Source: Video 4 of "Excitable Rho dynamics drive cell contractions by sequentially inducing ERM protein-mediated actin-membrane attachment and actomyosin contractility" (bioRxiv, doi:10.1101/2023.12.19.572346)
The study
The authors film single, sparsely plated human endothelial cells (HT-HUVEC, umbilical vein endothelial cells immortalised with hTERT) that move randomly on collagen-coated glass without directional cues. They use fluorescent reporters to study how Rho-family GTPases and their effectors relate to local movements of the cell edge.

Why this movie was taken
It belongs to a set of movies, one per FRET probe, covering Rac, Cdc42 and Rho. This cell stably expresses the RhoB sensor, a mainly plasma membrane-localised FRET probe for Rho activity. No drug treatment is mentioned. Left panel ("Localization", greyscale): where the probe is. Right panel ("Activity"): FRET/CFP ratio inside the segmented cell, higher ratio meaning more Rho activity; the colours appear to run from blue (low) to yellow (high). The scale limits are cut off in the legend (0.7 to 1.3 in sister movies). Frames are about 25 s apart, by the printed clock 0 to 62 min. Scale bar 20 µm.

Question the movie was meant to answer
Where and when does Rho activity change in a randomly moving cell, and how, if at all, does it relate to movements of the cell edge?

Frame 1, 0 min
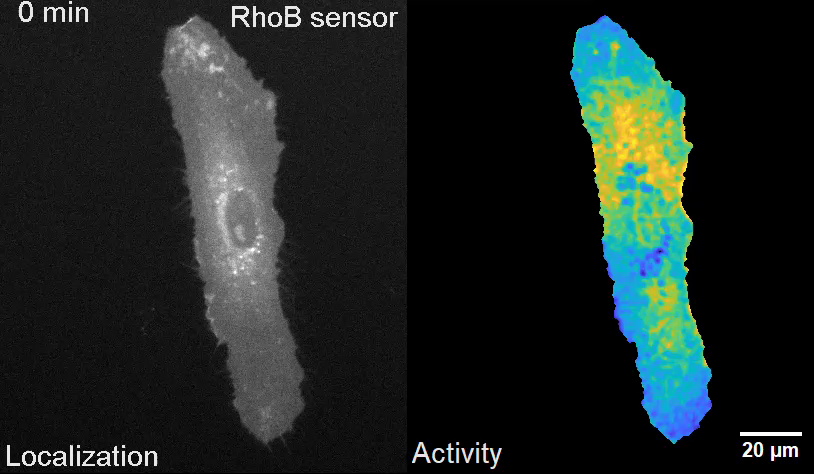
This endothelial cell is stretched along one axis, about 140 µm long, with low Rho activity at both ends and more in the body between. Crawling cells generally push their edge out by Rac- and Cdc42-driven actin assembly. GTP-bound Rho acts through ROCK and myosin II to contract and retract, and through formins to build actin, so it could serve either movement. GEFs load Rho with GTP and GAPs switch it off, so activity can shift locally within minutes. With no external cue, the cell must generate its own polarity, and the movie asks whether Rho activity follows edge advance or withdrawal.

The sensor spreads over the plasma membrane and also marks perinuclear puncta, probably endosomes and multivesicular bodies, where RhoB also resides (PMC5852563). Many puncta have a low ratio, from inactive Rho or perhaps from probe degraded or taken into acidic multivesicular bodies. Activity is highest between the nucleus and the broader end, with a weaker patch beyond the nucleus. One flank carries a thin high rim while part of the opposite flank is low, though slight channel misregistration could mimic this. Fine spikes along the flanks are filopodia or retraction fibres. Low Rho at both tips would suit two competing protrusive ends, but one frame cannot show which is advancing.

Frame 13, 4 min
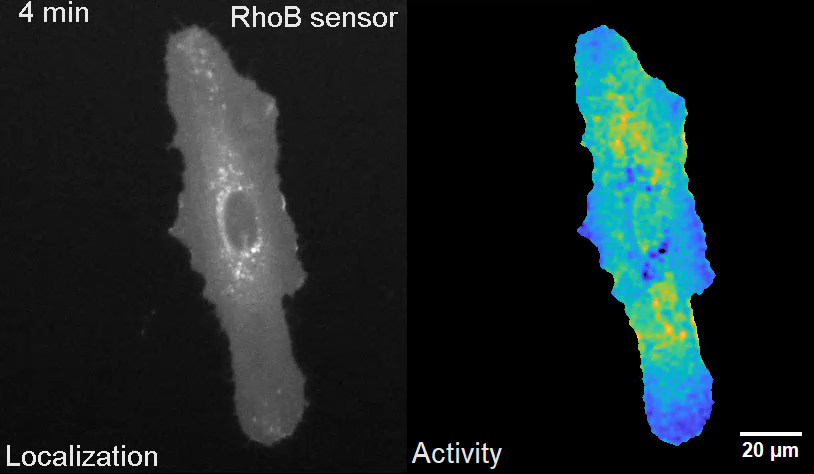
The cell is pushing out sideways beside the nucleus rather than at its tips, and Rho activity falls where it does so. One flank bulges at low Rho by about 1 min, reaches some 8–9 µm, and its protruding zone then spreads along that flank past the nucleus. A smaller protrusion, about 7 µm, grows opposite by 4 min, where Rho drops from moderate to low as the edge advances. The high rim is gone where the flank advances. This suits Rac- or Cdc42-driven actin assembly with Rho locally held off, perhaps by GAPs, though neither is measured here.

The narrower arm does the reverse: its formerly low flank draws in a few micrometres as activity there rises, consistent with ROCK–myosin contraction, while the patch beyond the nucleus persists. The patch toward the broader end fades.

Both tips stay low, yet one barely moves and the other retreats 2–3 µm, so my idea of two competing protrusive ends is weakened: low Rho does not by itself mean advance. Puncta clustered near the retreating tip are now strung toward the nucleus, probably inward endosome transport.

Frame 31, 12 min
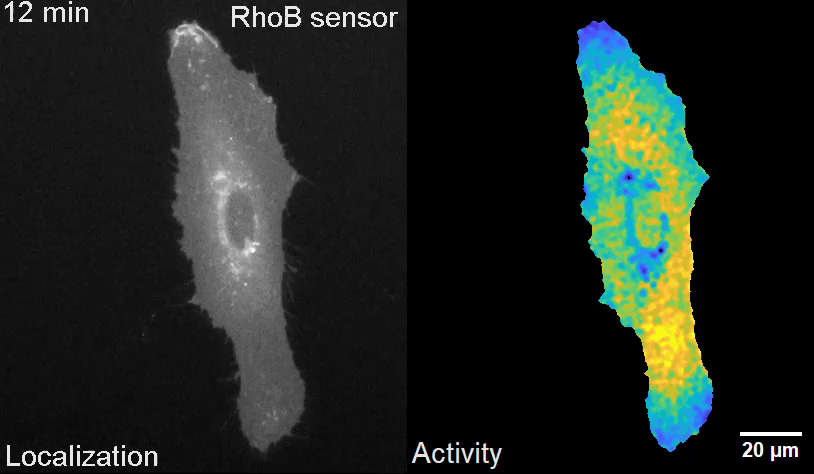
The cell has reversed its largest side protrusion, and Rho activity switched from low to high in the same piece of cytoplasm. The bulge beside the nucleus loses its low-Rho state between about 5 and 7 min, while its edge stalls and slips back 1–2 µm. Activity then climbs steeply from 8 to 11 min as the flank draws in further, about 7 µm in all, leaving a straight, high-Rho border with fine trailing strands, probably retraction fibres. Local Rho inhibition therefore lifts as advance ends, and ROCK–myosin contraction may then pull the edge in; myosin is not shown.

The protruding zone meanwhile travels on along the same flank toward the broader end, at roughly 8 µm/min, and builds a low-Rho corner there from about 6 min. The opposite flank's zone shifts instead toward the narrower arm, bulging about 4 µm at low Rho by 9 min. Neighbouring regions thus cycle in sequence rather than together.

Both tips ruffle in turn, the narrower at 8–9 min and the broader at 12, with little net advance. Rho in the narrower tip starts to rise after about 10 min without edge movement. The patch toward the broader end has recovered with only about 2 µm of nearby withdrawal; it may tension stress fibres there.

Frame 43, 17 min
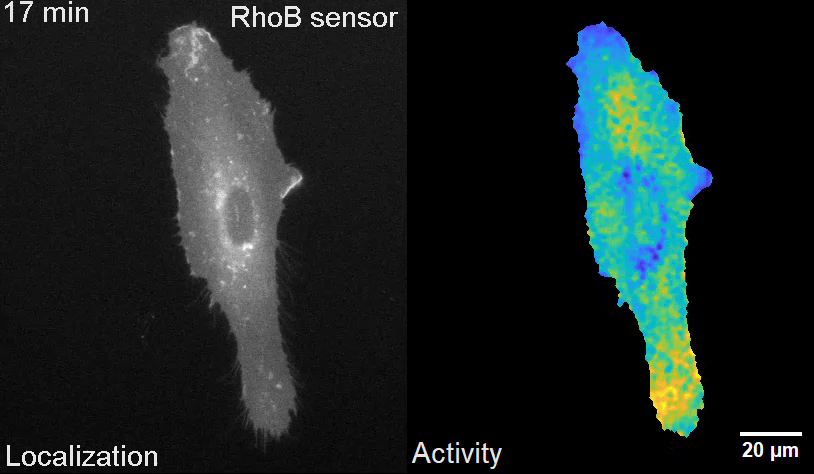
The cell is beginning to show a front and a rear: the narrower tip gives up its low-Rho state and withdraws, while the broader end stays low. In the narrower arm, Rho activity fades at the base and keeps rising in the tip, which holds still until about 14 min and then narrows and draws back some 4–5 µm. Rho therefore rises before this slow withdrawal, and ROCK–myosin contraction of a nascent rear is plausible. Between arm and nucleus, the flank that bulged around 9 min also turns: high Rho spreads into it by about 13 min and the edge draws in 4–5 µm by 14–15 min.

At the broader end, low Rho extends down one flank as that edge spreads about 4 µm, though the tip itself barely advances. Farther down the same flank, beside the nucleus, a low-Rho bulge lasts only from about 13 to 14 min. Opposite, a pointed corner grows into a small lobe after 15 min, its Rho falling as it emerges and its rim bright with sensor, probably folded, ruffling membrane.

Activity across the body also drops. Bleaching may contribute, but cannot easily explain the opposite change in the narrow tip.

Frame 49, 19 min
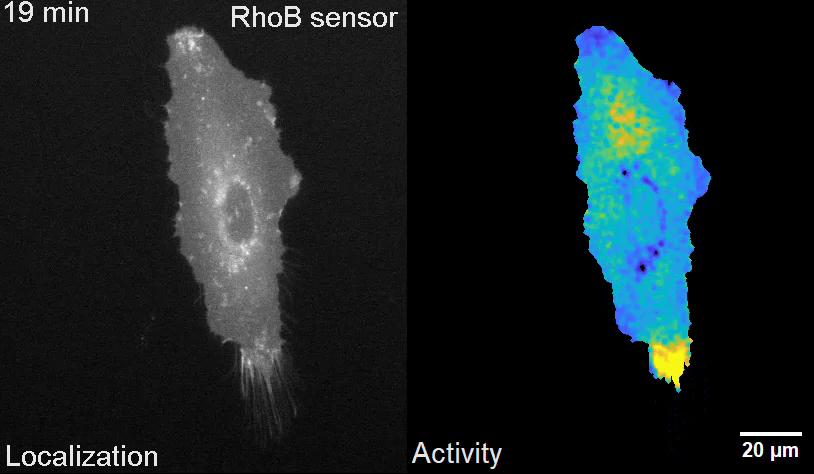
The cell now rapidly pulls in its narrow tip as a contracting rear, and Rho activity rises before the fast withdrawal. At about 17 min high activity spreads through the last part of the arm while the edge there is still only creeping back. The tip then draws in by about 16 µm in roughly 2 min as its ratio climbs to the top of the scale. Rho thus leads the speed-up as it led the first slow withdrawal, which fits Rho driving retraction through ROCK and myosin II, though adhesion release could set the timing. The sensor-marked membrane strands left behind are retraction fibres, probably still attached at their far ends.

The active zone gains a sharp inner border that shifts only a few micrometres while the tip shortens toward it. Just inside it, one flank widens by about 6 µm at low Rho, through protrusion or perhaps displaced cytoplasm. The flank between the side lobe and the broader end also turns low in Rho and spreads slightly. The broader tip itself gains no ground, so the cell is shortening rather than migrating forward.

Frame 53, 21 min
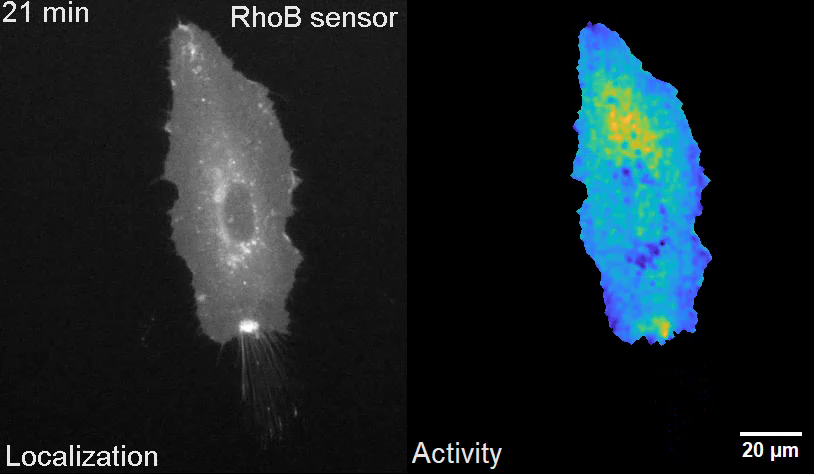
The cell finishes pulling in its narrow end and then lets Rho fall there. The tip withdraws another 10 µm or so, mostly by about 20 min, and stops roughly where the active zone's inner border had been, so that zone marked out the part to be removed. Activity fades after the edge stalls, leaving a small active patch by 21 min, so Rho outlasts the fast retraction, possibly until GAPs switch it off. The sensor gathers into a compact bright spot at the root of the retraction fibres, probably membrane folded by the collapse.

The flanks on both sides of this patch turn low in Rho and spread a few micrometres, and a bulge of about 7 µm appears beside the nucleus. Rac-driven protrusion is plausible, though displaced cytoplasm could help. The nucleus shifts by only 2–3 µm and the broader tip hardly changes, so the cell becomes shorter and wider, and my idea of a lasting rear weakens.

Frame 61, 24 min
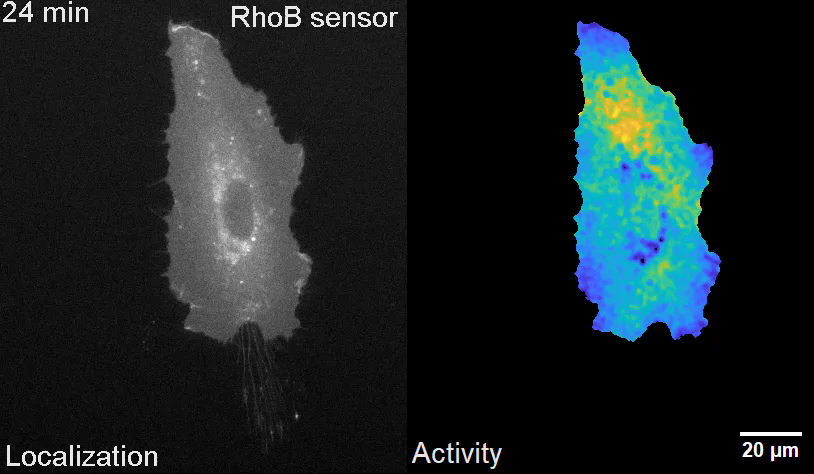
The cell turns its collapsed rear back into protruding edge. The last active Rho patch there fades by about 23 min, and the dense membrane spot at the root of the retraction fibres disperses, perhaps unfolding or being internalised. Low-Rho lobes on either side spread by up to about 6 µm, leaving a notch where the fibres attach. Displaced cytoplasm is now a less likely cause, since spreading continues minutes after the collapse; Rac-driven actin assembly fits better, and a lasting rear looks unlikely.

The flank between the broader end and the nucleus does the opposite. Activity extends there from the body from about 22 min, reaches the edge around 23 min, and the flank draws in by some 3–4 µm; the overlap leaves cause and effect open. By 24 min a small low-Rho protrusion interrupts this flank, again showing very local control.

The broader tip stays low in Rho and carries a sensor-rich, probably ruffling rim, but neither widens nor gains ground.

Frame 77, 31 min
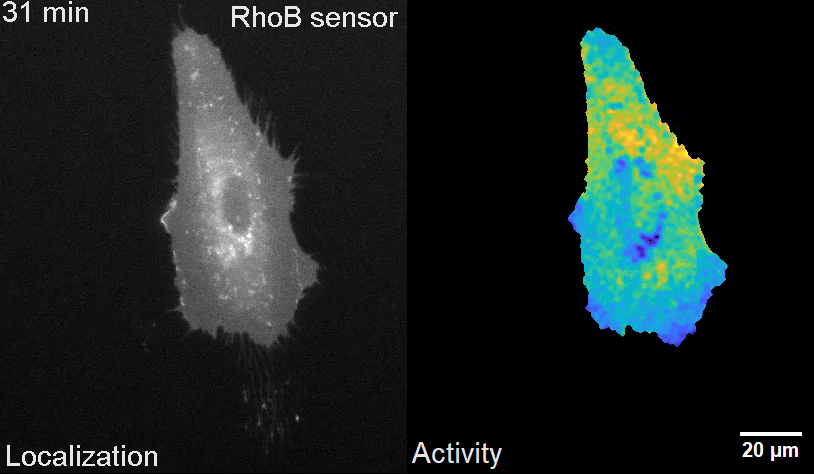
The cell is swapping its polarity: the formerly broader end is being drawn narrow as Rho switches on there, while the collapsed rear becomes the wide, low-Rho end. The patch between the nucleus and the old broad tip peaks at about 26–27 min, then extends to both flanks and outward, so the tip loses its low-Rho state by about 29 min. The flanks draw in some 3–7 µm, leaving fine strands, probably retraction fibres. The tip first advances about 2 µm while still low in Rho, then from about 28 min draws back 3–4 µm as its Rho rises. ROCK–myosin contraction is plausible.

The side lobe on one flank starts shrinking at about 29 min while still fairly low in Rho, and becomes highly active only by 31 min, with most of its withdrawal. Rho therefore does not always rise before withdrawal; lost protrusive drive may start it and contraction reinforce it.

At the former rear, the notch fills and one corner advances about 2 µm at low Rho as the old fibres thin and fragment. A new low-Rho bulge with a sensor-rich rim, probably ruffling, appears beside the nucleus around 30 min.

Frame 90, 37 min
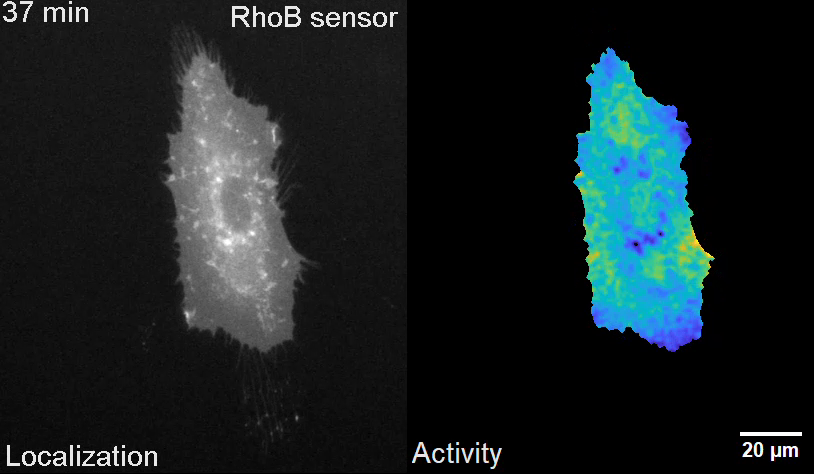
The cell abandons its polarity swap: the narrowing end shuts Rho off and starts protruding from its side, so my swap idea weakens. Activity there stays high until about 33–34 min and fades by 35. Only then does the formerly active flank push out a low-Rho lobe, about 7 µm by 37 min. Loss of Rho inhibition of protrusion, with Rac-driven actin assembly, is plausible. Bleaching alone cannot explain this fall, since Rho rises elsewhere.

The tip withdraws steadily by about 8 µm, leaving retraction fibres. Its own Rho is intermediate, close to the cell average, rising until about 34 min and falling while the second half of the withdrawal continues. Stored tension or adhesion release may therefore finish what contraction began.

Along the same flank, the active zone travels past the nucleus toward the collapsed former rear, at roughly 6 µm/min. It invades the low-Rho corner from about 34–35 min, before most of that corner's 4 µm withdrawal.

Opposite, the sensor-rich bulge flattens, and a second low-Rho lobe swells about 13 µm nearer the narrowed end around 33 min, then folds back within a minute or two. The former rear stays low but gains only about 1–2 µm.

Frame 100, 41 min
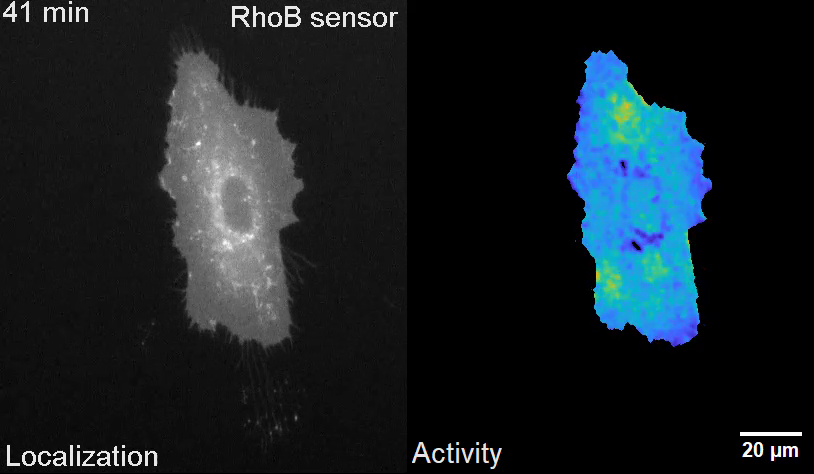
The cell now protrudes from both flanks around the nucleus, so it widens rather than choosing a front. The low-Rho lobe extends sideways, its protruding zone travelling some 20–25 µm along the flank, at about 7 µm/min, to the nucleus by 40–41 min and pushing that edge out up to about 9 µm. It follows the path of the Rho zone that passed along this flank minutes earlier. Sequential spread of Rac-driven actin assembly is plausible, though Rac is not measured here.

This protrusion stops abruptly beside the formerly active corner, which withdraws about 5–6 µm, mostly by 39 min. Rho lingers along that straightened border for about a minute, then fades to a thin rim, again outlasting contraction; residual tension may confine the lobe.

On the opposite flank, a sensor-rich rim, probably ruffling, marks low-Rho membrane at about 39 min. A small Rho hotspot nearby fades as that edge starts to bulge, by about 3 µm at 41 min.

Rho falls across much of the body, partly perhaps through bleaching, but the patch behind the narrowed tip persists. That tip stops withdrawing by about 38 min and regains some 2 µm as its Rho falls. The former rear slips back 1–2 µm at low Rho.

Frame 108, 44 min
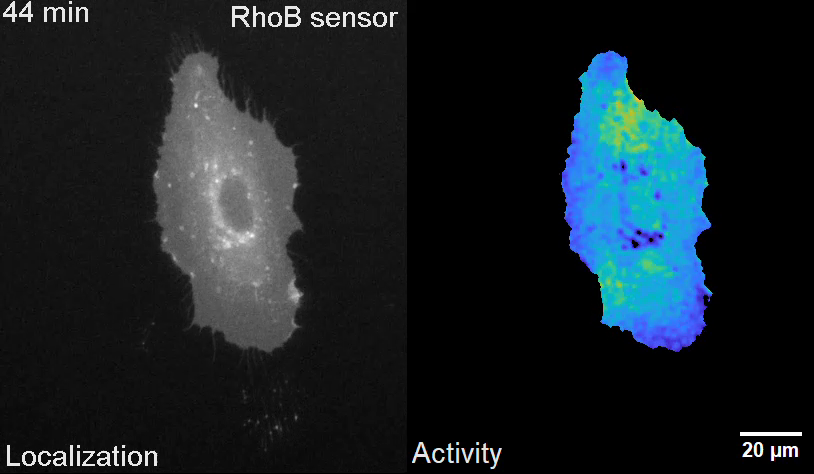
The cell now turns its most recently contracted border into a protrusion. The straight edge beside the former rear still carries a thin Rho rim just after 41 min. By 42 min it bulges as that rim breaks up, then advances up to 6 µm by 44 min while Rho keeps falling. Contraction therefore left this edge able to protrude within minutes, probably through Rac-driven actin assembly. A notch persists beside the nucleus, so residual tension remains possible there, but no longer along the whole border. The new lobe ends by folding slightly, leaving a sensor-dense, probably ruffling, spot.

The older lobe gives way at its other end. The Rho patch behind the narrowed tip strengthens and reaches that flank around 43–44 min, while its shoulder draws in about 4 µm and leaves fine strands. Cause and effect overlap.

Opposite the older lobe, a brief sensor-rich rim, probably a ruffle, precedes a 3–4 µm low-Rho advance beside the nucleus. The nucleus stays put: edges are remodelled without migration.

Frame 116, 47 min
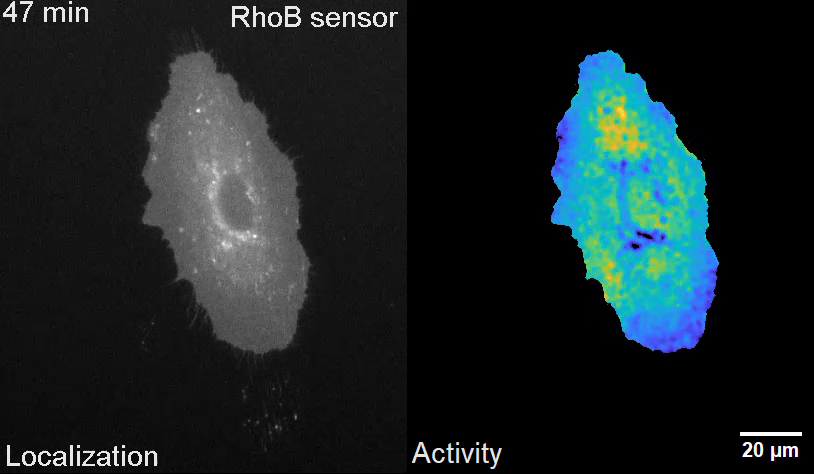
The cell now spreads on both flanks while contracting one corner of its former rear. That corner already held moderate Rho activity at 44 min; its Rho rises to about 46 min while the edge creeps in, then the corner withdraws fast, up to 6 µm in all by 47 min, leaving fine retraction fibres. Rho dips slightly in the withdrawn corner and builds strongly on the border next to it by 47 min, so Rho leads this retraction and the active zone then starts to move on, consistent with ROCK–myosin contraction. Toward the nucleus, the low-Rho flank keeps its advance, gaining 3–5 µm behind a patchy, probably ruffling rim. Opposite, the notch fills by some 5 µm at low Rho, so residual tension there has apparently been released.

On the old lobe's flank, a thin Rho rim shifts toward the nucleus. The shoulder draws in 2–3 µm, each part in turn, while the edge left behind dims slightly and protrudes about 4 µm.

The patch behind the narrowed tip reaches its strongest level in minutes, yet both neighbouring edges advance; interior Rho again need not mean retraction. Activity also begins to recover across the body, so bleaching probably contributed little to the earlier fall.

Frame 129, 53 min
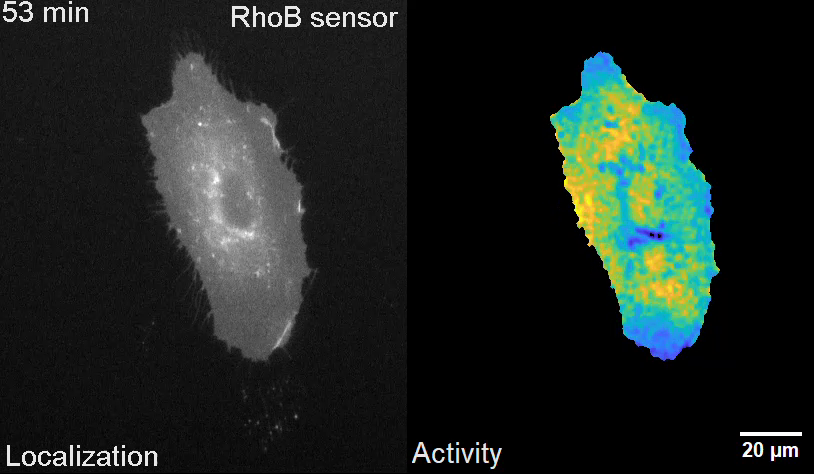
The cell now contracts nearly a whole flank: Rho activity spreads from the withdrawn former-rear corner past the nucleus, at roughly 7 µm/min, and turns the low-Rho protrusion there into a retracting edge. Activity reaches the bulge beside the nucleus at about 50–51 min with little movement, then most of its roughly 8 µm withdrawal follows by 53 min, leaving a straight high-Rho border with retraction fibres. Again Rho leads, consistent with ROCK–myosin contraction.

Rho also rises across the body, peaking near 51 min, which suggests cell-wide activation on top of local control; the cell's total area stops growing at about 49 min and falls as Rho peaks. The patch behind the narrowed tip expands toward its sides as that neck narrows, though the tip hardly shortens. Shoulders flanking it push out, one by about 4 µm and the other by 2–3 µm, by 51 min, at low Rho and then with sensor-rich, probably ruffling rims; one has lost its low-Rho state by 53 min and slipped back slightly.

The former rear gains only 2–3 µm at low Rho, while a dense rim persists along one side, probably folded membrane rather than productive advance.

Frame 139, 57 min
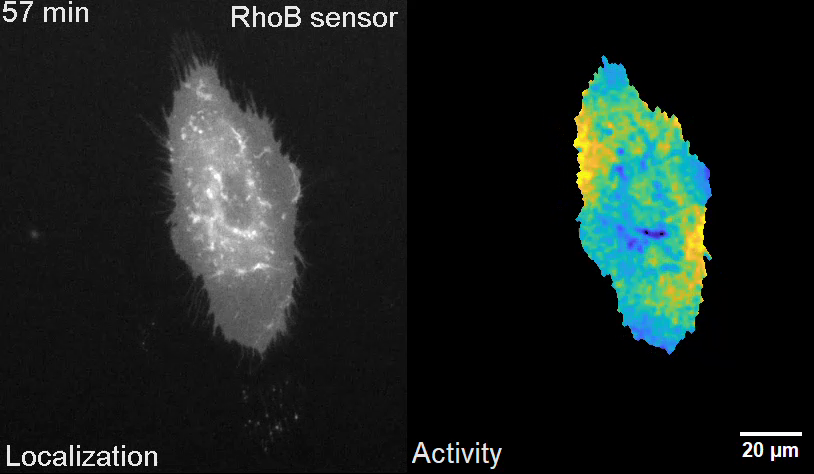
The cell is now contracting from both flanks, as active Rho zones travel along the edge. On the previously retracting flank, activity leaves the border beside the nucleus and concentrates toward the shoulder of the narrowed tip, peaking at about 55–56 min, while that shoulder draws in steadily by about 8 µm. The vacated border loses Rho first and then bulges about 3 µm by 57 min, so release of Rho again precedes protrusion.

On the opposite flank Rho builds from about 55 min into a new active zone that peaks near 56. Its edge draws in about 3 µm, roughly half of it before the peak, so rise and withdrawal overlap here. Just beside it, a low-Rho patch advances some 3 µm, while the shoulder beyond gains Rho and retracts, showing local control within one flank.

The former rear slips back about 3 µm while its Rho is still low, though beginning to rise. Retraction fibres now fringe much of the smaller cell, and sensor-rich puncta and ridges multiply, perhaps endosomes and slack membrane folding, though a focus shift could contribute.

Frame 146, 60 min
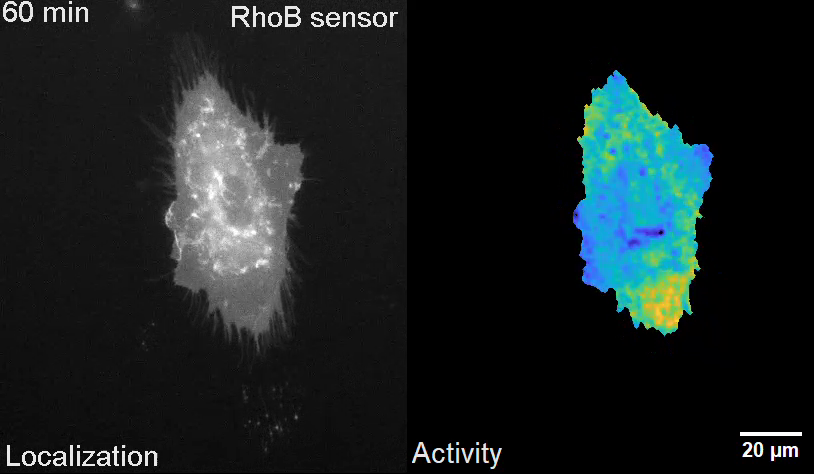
The cell hands Rho activity from its flanks to its former rear, contracting there while protruding from both sides. Both flank zones fade from about 58 min, and the active patch concentrates behind the former rear. Rho in the tip itself climbs only gradually as the tip withdraws 5–6 µm, from low at the start of this retraction to strong at around 60 min. Contraction just behind may pull it first, with local Rho reinforcing a retraction already under way, as in the earlier side lobe.

The flank border beside the nucleus keeps advancing as its Rho falls further, with low Rho spreading into the body. Its sensor-rich rim, probably a ruffle, folds back by 60 min, while the edge nearer the former rear gains 7–9 µm. The opposite low-Rho patch extends about 4 µm toward the narrowed tip. Rac-driven actin assembly is plausible at both. The narrowed tip slips back about 4 µm at intermediate Rho, which peaks around 59 min close to the cell average, trailing retraction fibres, so adhesion loss or stored tension may help.

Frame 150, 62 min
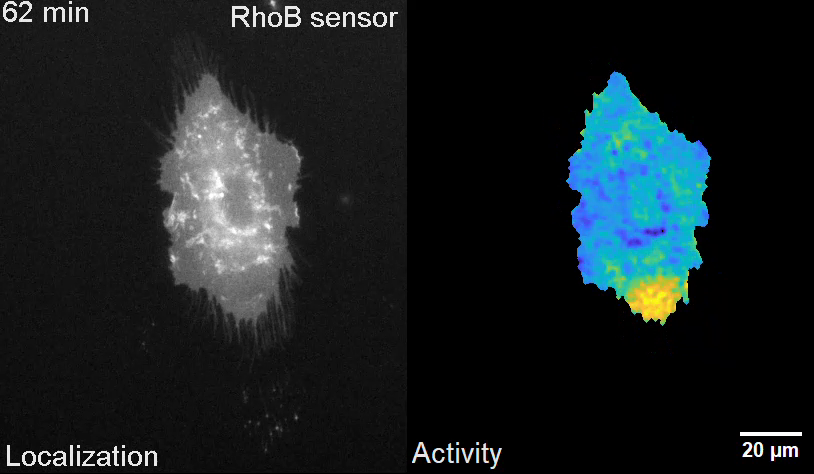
The cell ends the movie contracting its former rear while pushing out both flanks. Rho in that tip rises from a patchy zone to a compact patch near the top of the scale, filling the tip to its edge by 61–62 min. The tip draws in about 4 µm, somewhat faster than before as Rho climbs, and leaves retraction fibres. This supports local Rho reinforcing a retraction already under way, probably through ROCK–myosin.

On both flanks beside the nucleus, Rho falls first and new bulges of about 3–5 µm follow by 61–62 min, probably through Rac-driven actin assembly. The older protrusions stall at low Rho with folding, sensor-rich rims, probably ruffles, so low Rho permits advance without ensuring it.

Across the hour, strong Rho near an edge usually accompanies retraction, and advancing edges are mostly low in Rho. On average, flank Rho starts to rise as advance ends and peaks about a minute after the fastest withdrawal, though in some places it clearly leads. Active patches inside the body, and withdrawals that begin at low Rho, show the link is not strict. Cause remains untested without perturbing Rho.

